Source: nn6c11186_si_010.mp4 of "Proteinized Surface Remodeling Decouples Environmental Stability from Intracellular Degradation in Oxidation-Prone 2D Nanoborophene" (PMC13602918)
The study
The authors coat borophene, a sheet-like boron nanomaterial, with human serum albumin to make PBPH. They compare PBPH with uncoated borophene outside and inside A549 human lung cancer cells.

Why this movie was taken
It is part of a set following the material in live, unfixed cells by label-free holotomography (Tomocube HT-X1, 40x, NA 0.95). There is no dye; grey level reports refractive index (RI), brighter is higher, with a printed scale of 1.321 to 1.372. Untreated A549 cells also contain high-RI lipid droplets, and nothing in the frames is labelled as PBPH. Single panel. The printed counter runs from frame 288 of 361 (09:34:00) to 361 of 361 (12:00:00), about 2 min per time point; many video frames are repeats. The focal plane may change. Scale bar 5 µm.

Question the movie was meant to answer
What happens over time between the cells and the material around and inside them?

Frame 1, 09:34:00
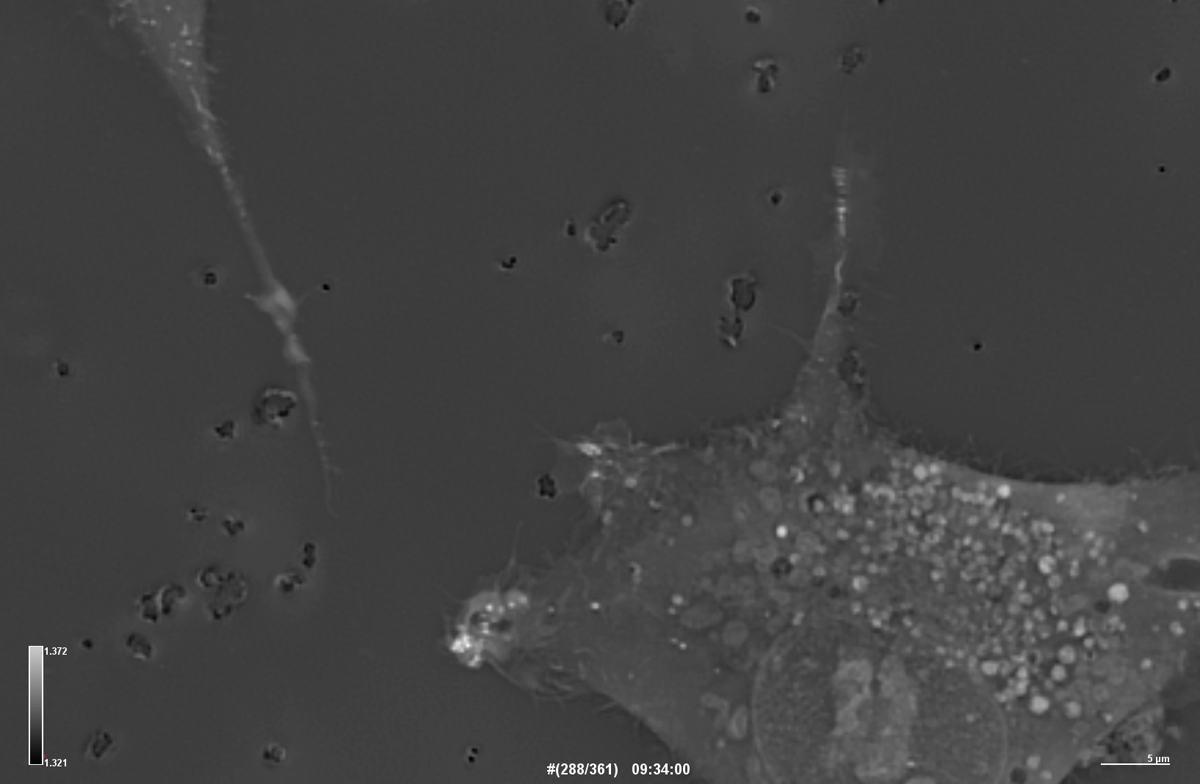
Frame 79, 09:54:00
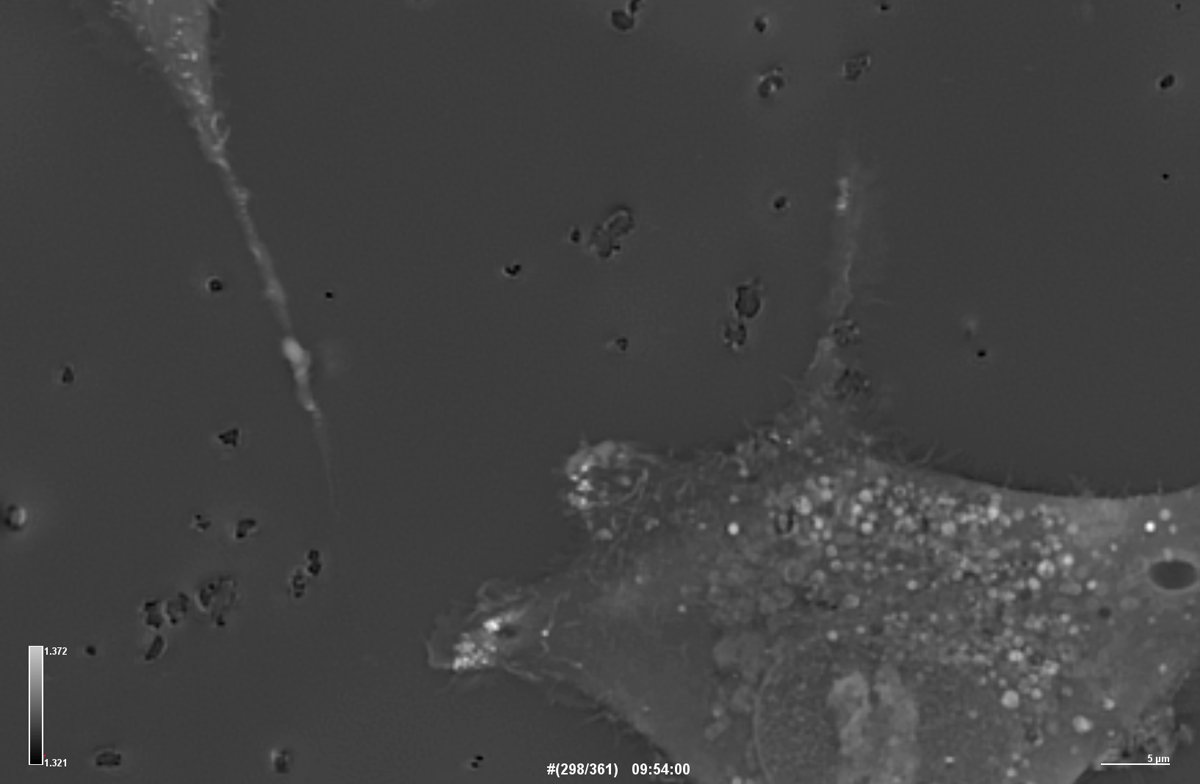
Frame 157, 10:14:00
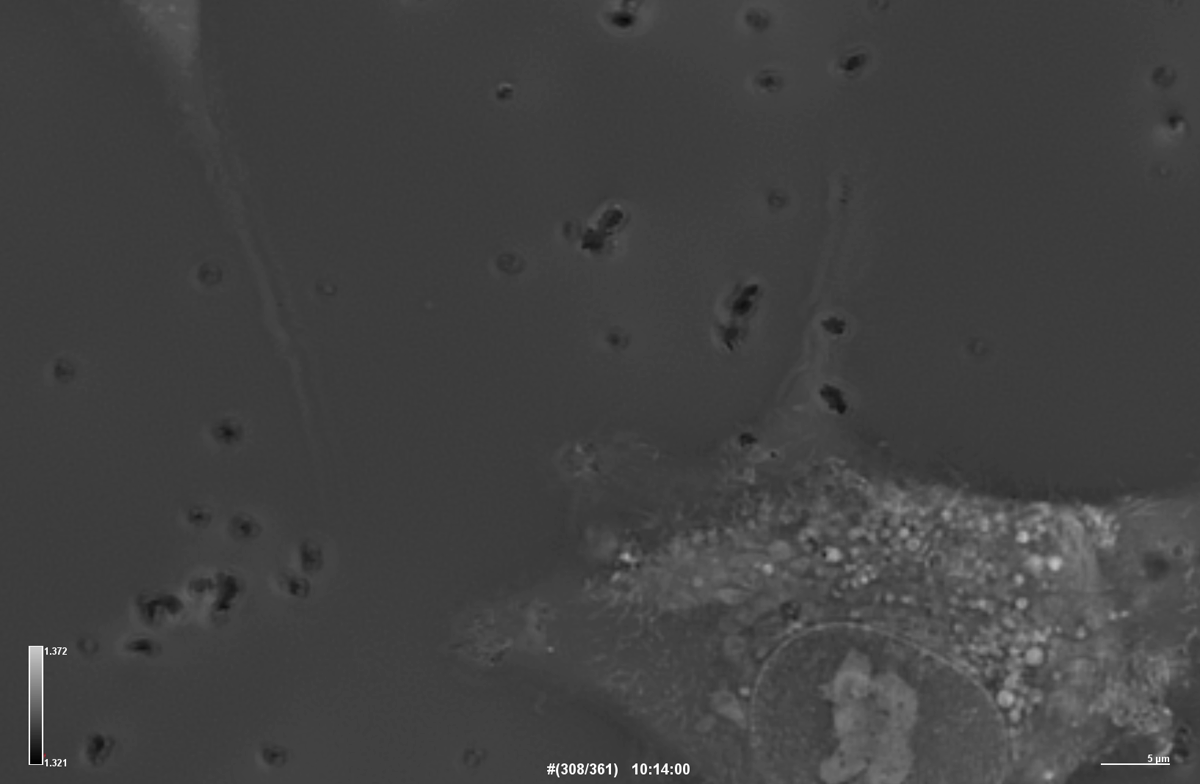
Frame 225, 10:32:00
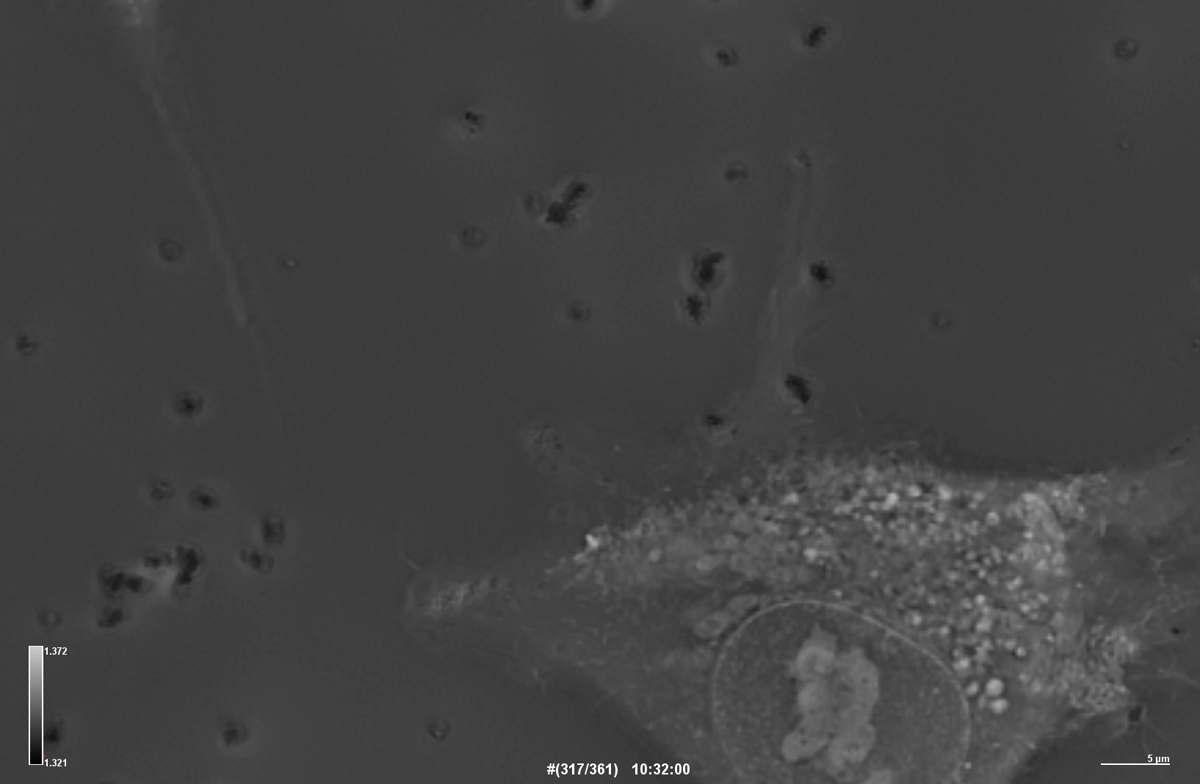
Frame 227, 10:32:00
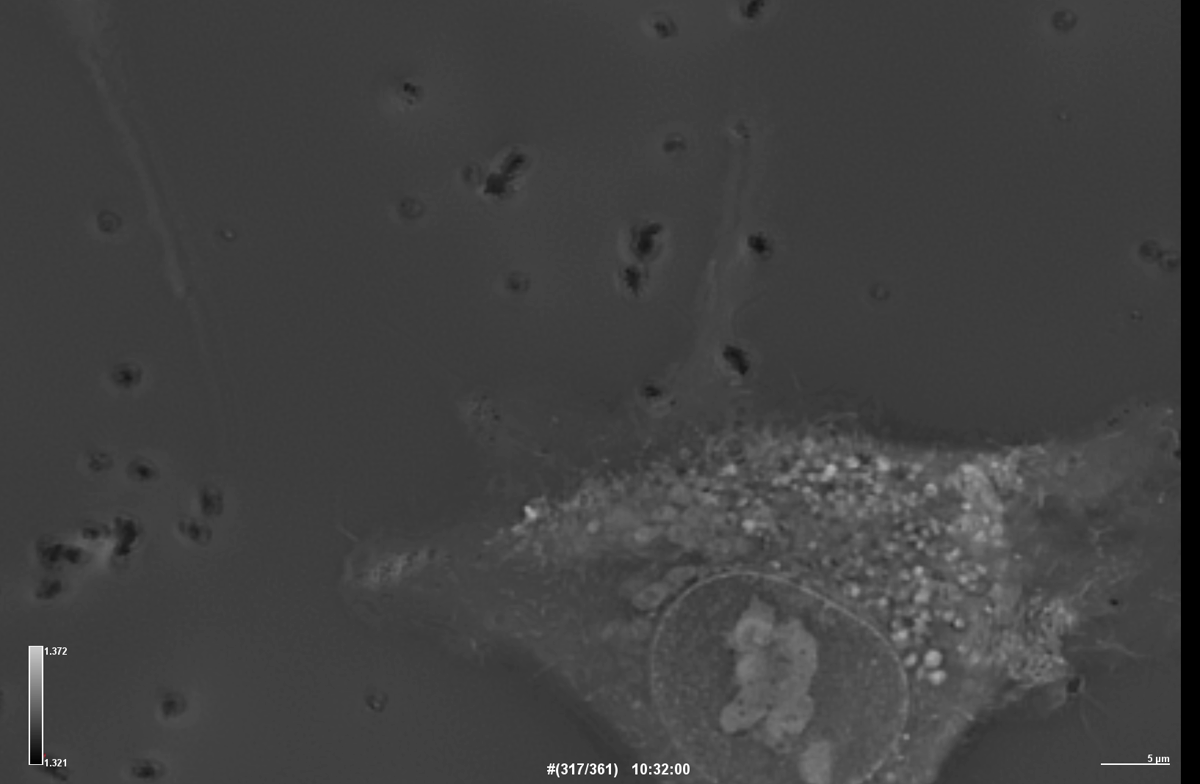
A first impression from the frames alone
Two neighbouring clumps on one process separate, one creeping cellward and the other wandering outward. Seen: relative to settled clumps, the lower clump creeps about 6 µm toward the cell margin over the movie. The upper one swings back and forth by micrometres, crosses the process and ends about 5 µm farther out. The gap grows from about 4 to about 16 µm. Known: surface-bound cargo coupled to actin can ride rearward flow or be pulled in along filopodia. Inference: one process may hold one clump by flow-coupled adhesion and the other by a loose tether. The lower clump's average of a few micrometres per hour would be slow for freely coupled actin flow, so weak coupling or slow retraction of the base is possible.

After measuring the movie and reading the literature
Two stuck clumps part on one cell arm
On one arm of one lung cancer cell, an inner dark clump drifted about 5 µm towards the cell while the arm's base drew back by perhaps half as much, and an outer clump jiggled about with no clear direction until a late outward shift in the last ten minutes.

This is one pair of clumps on one process of one cell. No label, inhibitor or second pair is available, so the causes below are untested.

Seen: after removing stage pans against five settled clumps, the inner clump ends 5.5 µm nearer the cell, the outer 5.3 µm farther out, and the gap grows from 4 to 15 µm. Settled clumps stay within a fraction of a micrometre. Both were followed by eye through 72 sampled time points, with the outer one covered by a floating clump once.

The inner clump drifts at about 2.4 µm/h. Its trend is modest: p = 0.02-0.04 overall, 0.06 and 0.14 in the two halves. The outer clump takes 1.1 µm steps equally often both ways and changes sides of the process. It shows no net trend before 138 minutes (p = 0.90). About 4 µm of its outward shift came in the last ten minutes, as a bright body appeared beside the distal process. That link rests on timing alone.

The first reader listed motion of the base as a refuting outcome. The evidence is mixed. For it: the level where the process widens receded 2-3 µm in step with the clump, also with the clump set to background, and on the opposite flank; a third clump there moved 2.4 µm cellward. Against it: with the clump painted over at cell brightness the recession was only 1.2 µm and its correlation no better than shifted data; after 80 minutes the third clump moved 0.3 µm while the inner clump moved 2.0 µm; the right edge of the base moved only 0.6-0.7 µm. The base probably supplies part of the motion, perhaps half. What remains may be slow surface transport, uneven shortening or chance.

Ordinary rearward flow fits poorly: virus particles on protrusions move at 2.2 µm/min, some fifty times faster, and beads on lamellipodia at 46 nm/s. Weak coupling remains possible.

I saw no comparable pair in 0 of 4 other movies, viewed mostly as sparse sheets. That the clumps are PBPH is assumed. The source passages read do not describe this, nor does the supplement text or its S8 and S9; Figures 8 and 9 were available as captions only. Confined, drifting and directed surface particles on protrusions are already known. I score this as a real but small case of a known kind.

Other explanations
1. Weak coupling of L to rearward actin flow as main driver, about 25%. For: cellward trend, excess over the base, base marker nearly still after 80 min. Against: 2.4 µm/h is some fifty times slower than 2.2 µm/min for virus particles on protrusions and also far below 46 nm/s for beads on lamellipodia. Not tested.
2. Pulling by fine surface fibres, about 10%. For: bright fibres at L in frames 275-320. Against: L moves slightly outward near 80-90 min. Not tested.
3. Chance wandering, about 15% for L, since neither half of its record is significant alone; the leading account of U up to 138 min (p = 0.90).
4. Registration, pan or focus artefact, under 3%: settled clumps stay within a fraction of a micrometre.
5. Medium flow moving U: not excluded; loose clumps drift past.

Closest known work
Nearest: PMC2518865 (opened, passages). Papillomavirus pseudoviruses on HeLa cells show confined, slow-drift, random and directed motion; on protrusions, diffusion or directed motion at 2.2 ± 0.8 µm/min matching actin flow. Same: surface particles on protrusions differing in mode of motion, directed ones cellward. Differs: 55 nm viruses, fast imaging, actin label and inhibitors; here micrometre clumps over 2.4 h, some fifty times slower, with a receding base.
PMC5299216 (opened, passages): beads on 3T3 lamellipodia move rearward at about 46 nm/s, dependent on actin turnover. Same: cellward surface cargo. Differs: speed, cell region, inhibitors.
PMC12849310 (opening only): surface particles not moving in spite of cortical flow in detached Dictyostelium.
PMC12914502 (opening only): label-free imaging of nanoparticle uptake and trafficking.
Left as new: only this single pair of clumps, at this slow rate, in this material.

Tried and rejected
Wide-window tracking of U merged with L from frame 51; replaced by seeds and a narrow window. Column edge detection of the base was noisy on the left; replaced by fork level with implausible values dropped and a third clump. Independence of the fork level from L was then tested with three variants: two held, one did not. Smooth outward travel of U rejected. An earlier draft gave base retraction as the larger share at 65%; the 43-47% estimates and a check do not support that.

